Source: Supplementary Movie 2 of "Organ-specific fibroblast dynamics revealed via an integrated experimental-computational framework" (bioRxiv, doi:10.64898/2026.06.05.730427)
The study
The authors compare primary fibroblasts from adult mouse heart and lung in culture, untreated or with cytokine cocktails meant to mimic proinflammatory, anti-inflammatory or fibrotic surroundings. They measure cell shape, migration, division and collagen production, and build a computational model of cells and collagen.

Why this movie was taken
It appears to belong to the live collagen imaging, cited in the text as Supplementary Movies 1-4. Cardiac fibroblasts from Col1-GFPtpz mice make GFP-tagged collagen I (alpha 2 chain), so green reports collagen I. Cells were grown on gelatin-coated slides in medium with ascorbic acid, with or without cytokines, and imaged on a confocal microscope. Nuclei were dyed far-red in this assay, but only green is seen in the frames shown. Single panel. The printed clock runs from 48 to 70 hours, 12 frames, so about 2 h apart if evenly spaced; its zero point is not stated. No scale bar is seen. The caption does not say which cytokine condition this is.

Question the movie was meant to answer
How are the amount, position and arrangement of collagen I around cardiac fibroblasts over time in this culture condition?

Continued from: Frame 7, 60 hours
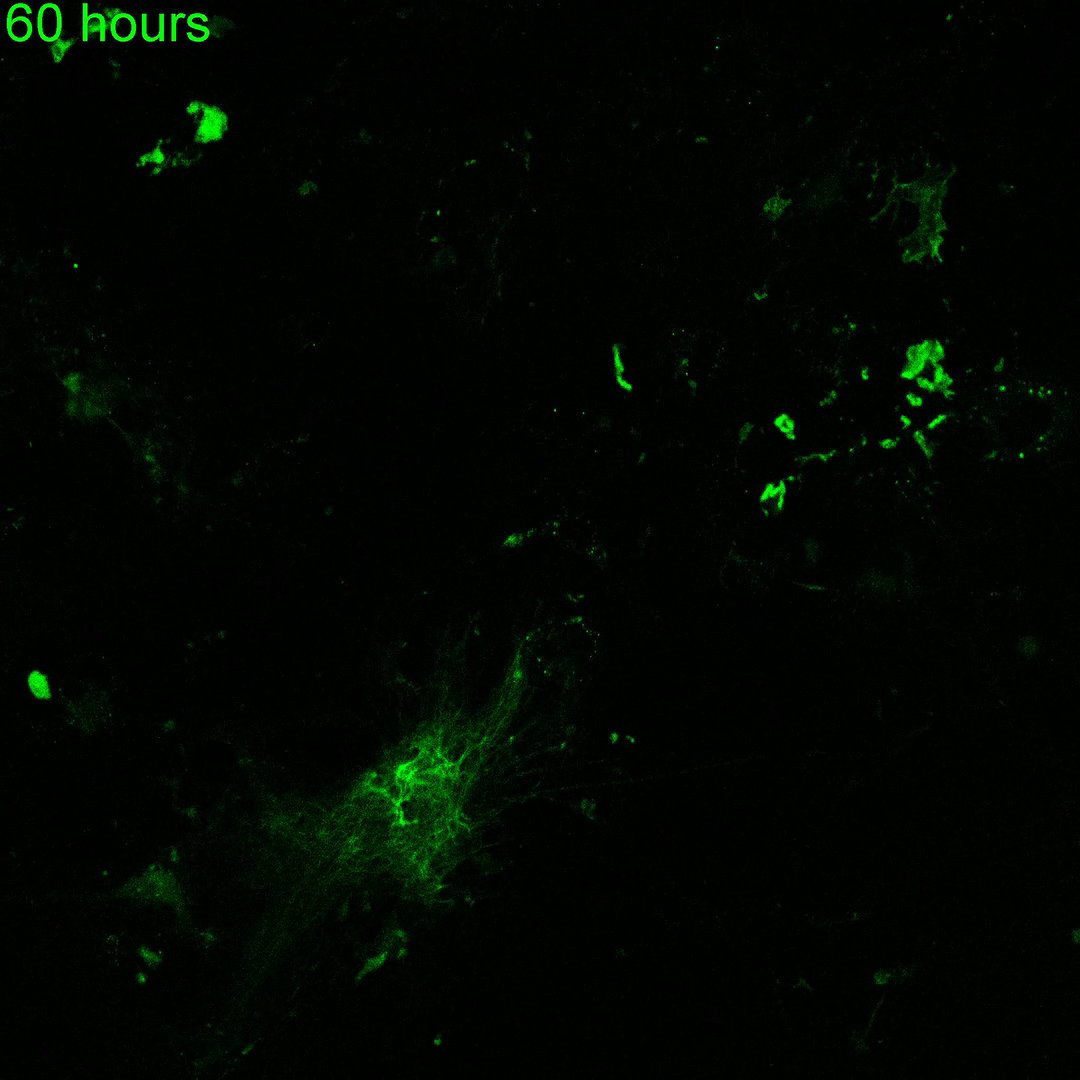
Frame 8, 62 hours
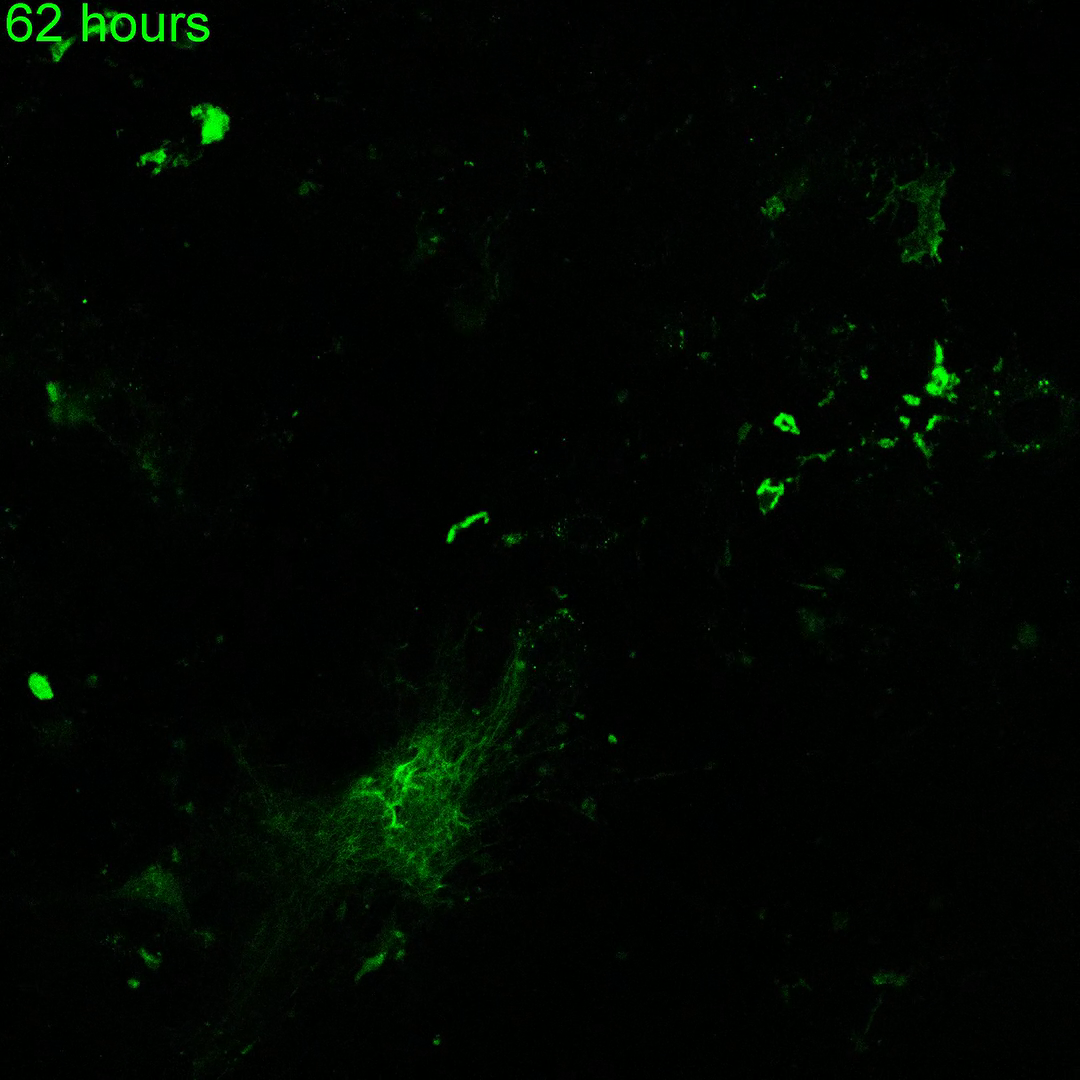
The fibroblasts are still moving and refolding existing collagen I, and the network dims a little more rather than building up. The kinked rod has left its place near the clumps, and a rod of similar length now lies at a flatter angle about four rod lengths away, toward the tip of the main network. If it is the same piece, a fibroblast is probably carrying it, since neighbouring collagen stays put; its course has changed since the last interval, as a cell's path would.

The largest clump changes most: its broad sheet disappears, leaving a narrow, compact mass with an upright spike, and the bright area there shrinks by about a third. The sheet may have folded edge-on, left the focal plane or been taken away; nothing here shows which. The wedge has become a closed loop, while the nearby loop and jagged patch barely change, so the forces remain local.

Within the fan, the network's core strands condense into fewer branches, the largest redrawing so far. The straight line off the side strand is still visible in its outer part. Just beyond the tip, puncta again outline a dark oval, probably a second fibroblast's nucleus, while the tip's own arc loses most of its far side. More compact bodies now lie along the fan's flank.

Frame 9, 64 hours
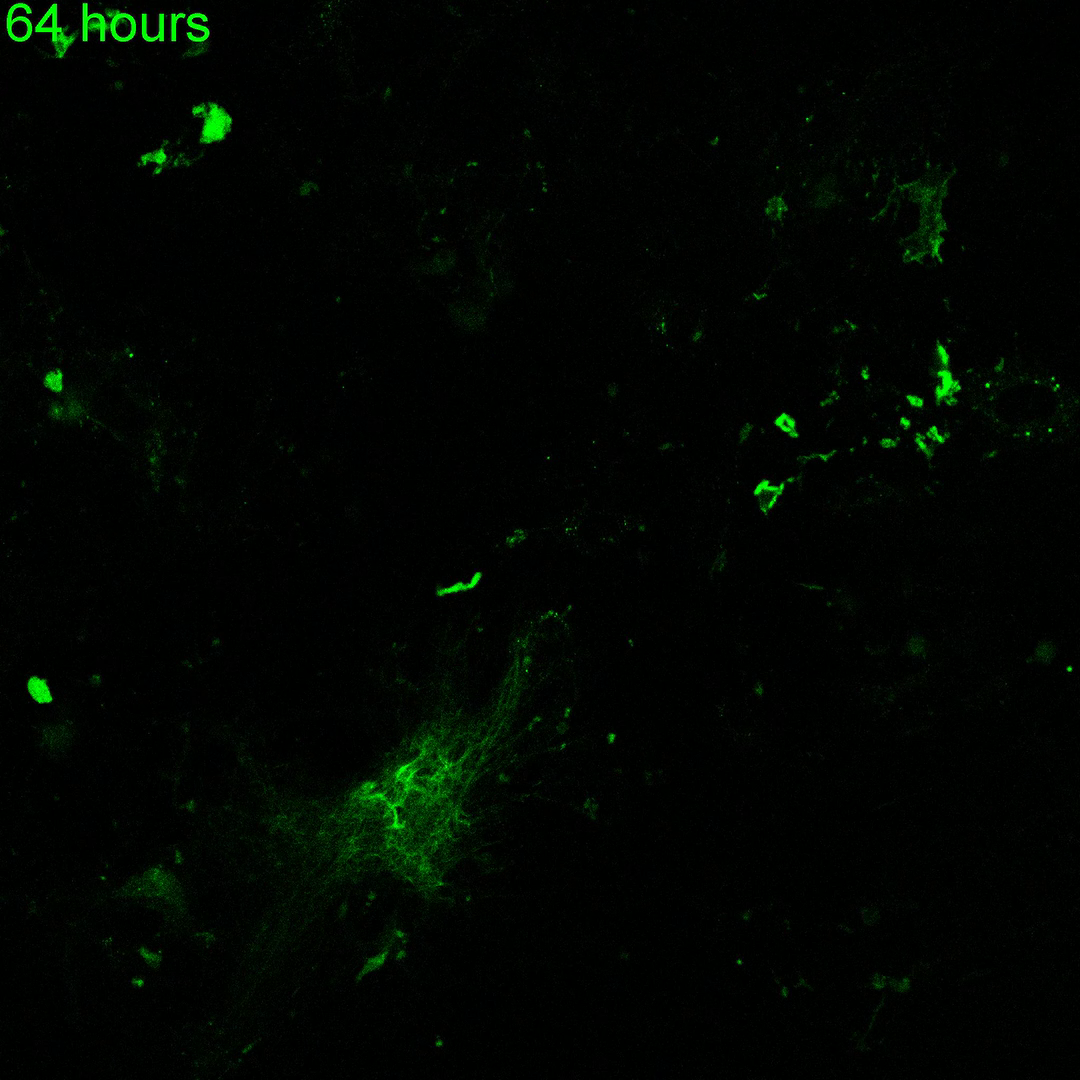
The fibroblasts are still transporting and refolding collagen I, with no net deposition. What is probably the same kinked rod has moved only about one rod length toward the main network, against roughly four in the last interval, and its bend has shifted toward one end. A flexible piece held by a cell that changes speed and direction would behave this way; the carrier itself remains unseen.

The main network changes less than in the last interval: its core keeps the same main branches, one lobe becomes brighter, and its thinner fibrils go on fading. The long straight line off the side strand is no longer visible, leaving only a short stub and the body at the strand's old end. A fibril that had been let go, a withdrawn cell process or a focus change could explain this.

Among the clumps, two small pieces below the largest one have drawn together, while the wedge's loop, the nearby loop and the jagged patch stay put. Next to the largest clump, puncta and faint haze still ring a dark oval, slightly displaced, probably vesicles and cytoplasm around a fibroblast's nucleus, placing a candidate cell close enough to tug on these pieces.

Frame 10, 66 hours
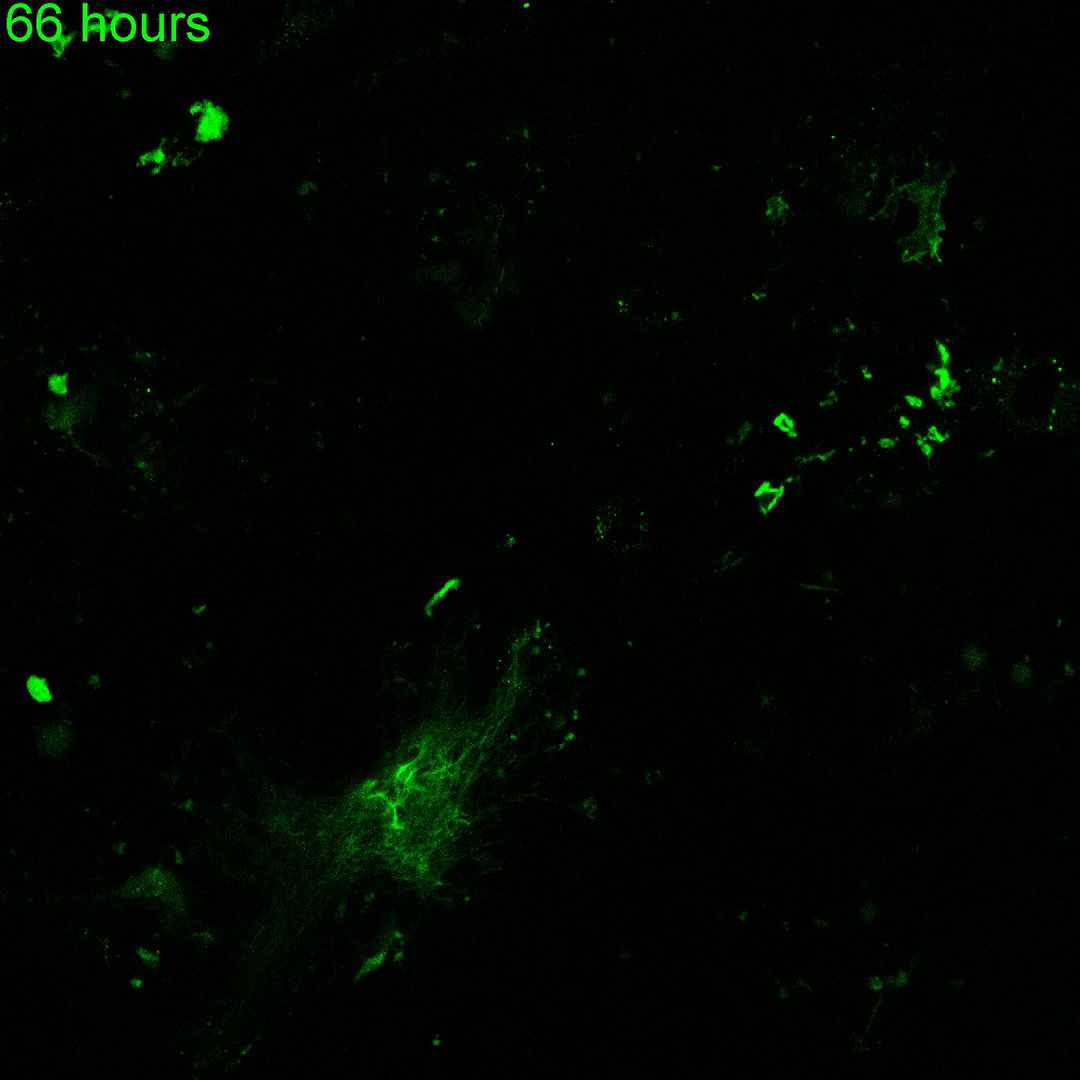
The collagen I around these fibroblasts is still being moved rather than built up. What is probably the same rod has shifted less than half its length, mostly sideways along the network's edge, but it has straightened and turned steeper. Its slow travel and changing bend fit a flexible piece being pulled by a cell that has nearly stopped, or collagen catching on the substrate; its carrier remains unseen.

The main network is at its quietest, with core branches almost unchanged. At its tip the arc of puncta has drawn in around the end of the fibril bundle, and compact bodies now dot the fan's flank. They may be vesicle-bearing cell parts, debris or taken-up collagen, and only a marker could tell. The scatter just beyond has tightened around a dark oval and shifted away, probably as a vesicle-bearing fibroblast moves.

Among the clumps, the wedge's loop and the largest piece barely change. The dark oval beside the largest clump stays sharp but now has its long axis upright, with puncta and haze still around it. A fibroblast's nucleus has probably turned or changed shape as the cell moved, with little effect on the collagen next to it. Elsewhere, a faint patch beside a compact clump shows a clearer, curved thin process, perhaps a fibroblast holding procollagen.

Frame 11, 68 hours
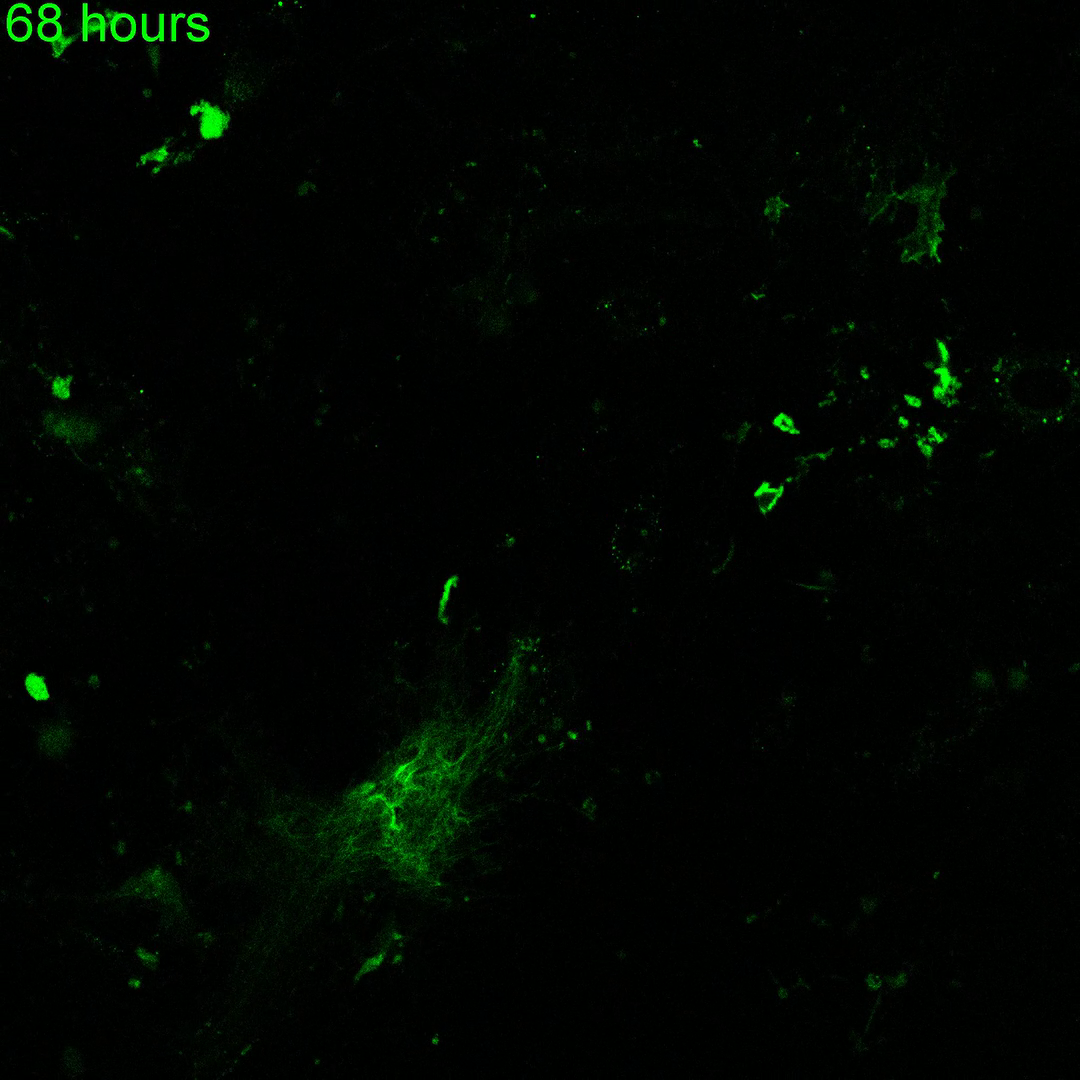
The fibroblasts are still moving collagen I rather than visibly adding to it, and the interval is quiet overall. The isolated rod has stopped advancing and pivots instead: its end farther from the main network stays almost in place while the other swings, leaving it nearly upright with small hooks at both ends. That suggests one end is caught on the substrate or held by a cell while force acts on the other, and argues against free drift.

The main network keeps its core strands almost unchanged, and the clumps, including the wedge's loop, barely change. At the end of the fibril bundle, puncta have bunched into a tight group, and the compact bodies along the flank have changed places, so whatever carries them is still active there.

The dark oval beside the largest clump has swung back from upright to lengthwise across the field, still rimmed by puncta and haze, as expected if signal in the cytoplasm surrounds an unlabelled nucleus. That cell is active, yet the clump hardly responds, so being close is not enough to show it pulls on the collagen. The oval beyond the network's tip has shifted slightly and become clearer. The faint patch near the other compact clump has flattened and its process dimmed, fitting a cell changing shape or focal plane.

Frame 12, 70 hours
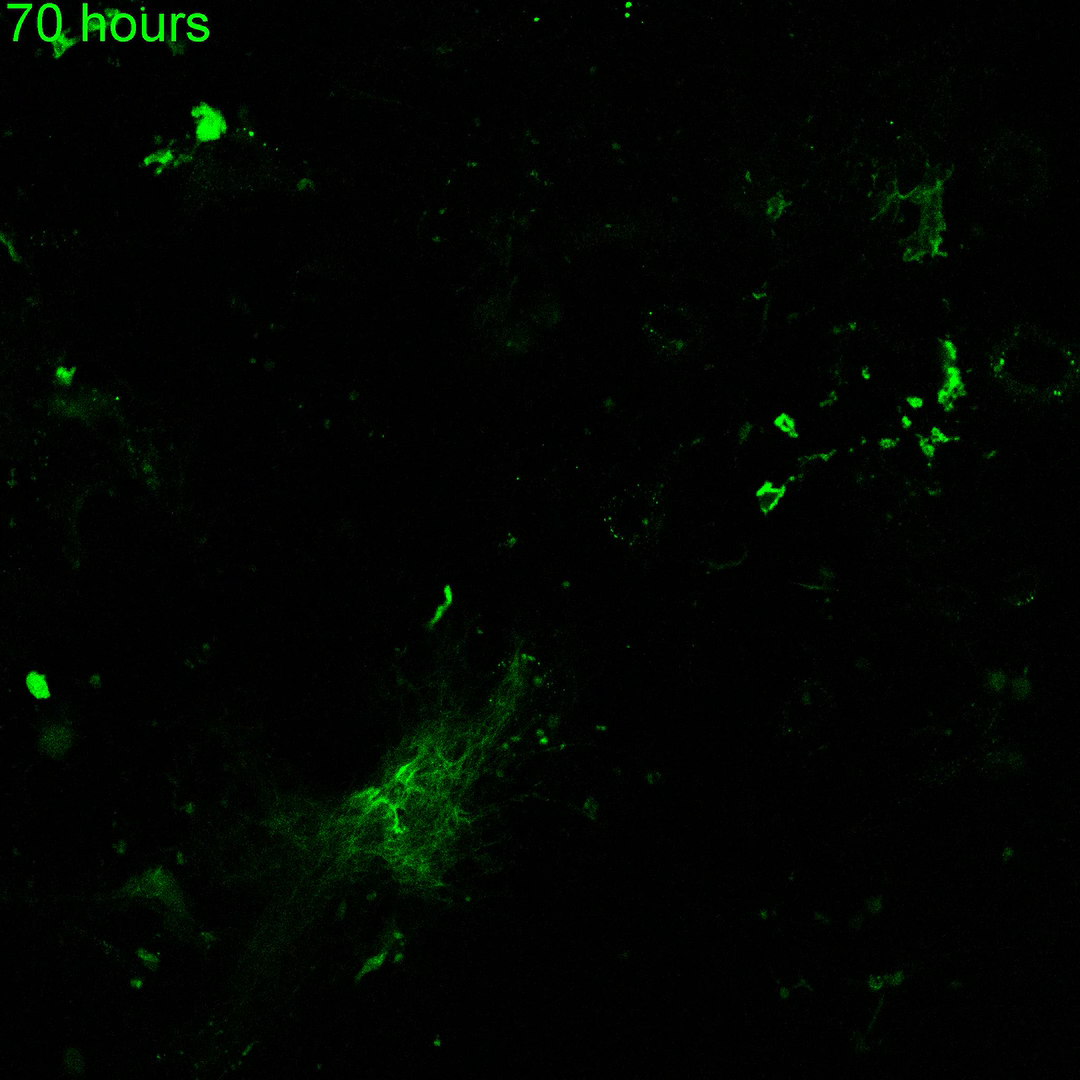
The fibroblasts end the movie still shifting collagen I they already have, with no net build-up. The main network keeps most core branches, while its core outline is redrawn slightly after the quiet spell. The rod's end nearer the network swings again, but its far end now slips slightly too, so any anchor there is not rigid.

More of the work looks cellular. Above the oval beyond the network's tip, a wide, broken ring of puncta has tightened around a dark centre, probably vesicles around another fibroblast's nucleus. The oval beside the largest clump has moved by about half its length, and the clump's spike bends slightly at its tip; tugging by that cell is possible but not shown. A compact clump and the faint patch beside it move the same way, as if one cell carries both. Faint haze with puncta now lies on the other side of a bright clump that barely moves, perhaps a fibroblast passing it.

Over these 22 hours, collagen stays patchy: one persistent aligned network and separate, repeatedly refolded pieces. The network's signal has fallen by over a quarter, by about a fifth in its core and by half in its faintest fibrils. The jagged patch has brightened instead, so uniform bleaching is not the whole answer; turnover, release and focus remain possible, as does deposition outside this focal plane.

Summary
Cardiac fibroblasts secrete procollagen I, which is trimmed and assembled into fibrils near the cell surface; other work shows that cells also pull, align and take up this matrix, and that osteoblasts push tagged collagen networks into new shapes (PMC6759523). Here, collagen already forms one aligned network at 48 hours, with compact clumps and faint, probably cellular patches elsewhere. Over 22 hours its position and main axis persist while core strands are redrawn, most at 58–62 hours and least at 56–58 and 64–68. Its signal falls by over a quarter, fastest from 58 to 64 hours: about a fifth in the core, half in the faintest fibrils. The side strand fades by 56 hours; a straight line overshooting its old course is seen from 58 to 62, then lost.

Separate pieces are worked individually. The wedge folds by 54, collapses at 56, reopens at 58 and holds a closed loop from 62, while the jagged patch barely moves. The largest clump loses its broad sheet at 62. A rod appears at the field's edge at 56, probably travels past the clumps to beside the network by 64, then slows and pivots through 70. Puncta repeatedly ring dark ovals, probably fibroblast nuclei. Traction by unlabelled cells best explains these local changes.

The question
The movie answers this partly. Visible collagen I does not increase between 48 and 70 hours; the network dims, while the jagged patch brightens, so uniform bleaching alone does not explain it. Loss of thin fibrils, focus or turnover may contribute. Companion movies 3 and 4 show overall signal rising by roughly 15% and 40% over the same clock and networks spreading, so this kind of imaging can show build-up; movie 1 dims, as here. Their conditions and settings are not given, so brightness cannot be compared between movies. Collagen here is patchy: one network holds an aligned fan around a tangled core, while clumps stay concentrated in one region and much of the field stays dark (48, 54, 60, 64 and 70 hours). Arrangement changes locally through folding and transport, seen in the wedge from 48 to 62 hours and the rod from 56 to 70. Position relative to cells remains largely inferred because nuclei and membranes are not labelled in view. One focal plane cannot exclude deposition elsewhere or secretion balanced by turnover, and the cytokine condition is unknown.

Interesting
First, the rod's changing speed, bending and pivoting (56–70 hours) suggest that fibroblasts can relocate preformed collagen as well as deposit it. I am moderately confident in transport, less in the rod's identity across the large jumps at 58–62 hours. Imaging every few minutes with a membrane dye, with and without myosin inhibition, would test this.

Second, puncta ring dark ovals beside the largest clump (faintly from 48, sharply at 62–70 hours) and beyond the network's tip (58–70). The first oval turns upright at 66 and back at 68 while the clump beside it barely responds, so nearness alone does not prove pulling. Puncta also draw in around the end of the fan at 66–70 hours, and compact bodies collect on its flank as fine fibrils fade. They could be procollagen carriers, internalised collagen, autofluorescent lysosomes or debris; a link to the fading is a guess. The far-red nuclear channel, LAMP1 and ER-exit markers, and GFP-negative cells would separate these.

Third, core strands rearrange inside a persistent fan, and the wedge refolds while a jagged patch stays almost fixed. Anchorage or crosslinking may differ between structures. Confidence is moderate for local differences, low for cause. Z-stacks, fibronectin staining, lysyl oxidase inhibition and photobleached marks on fibrils would test this.

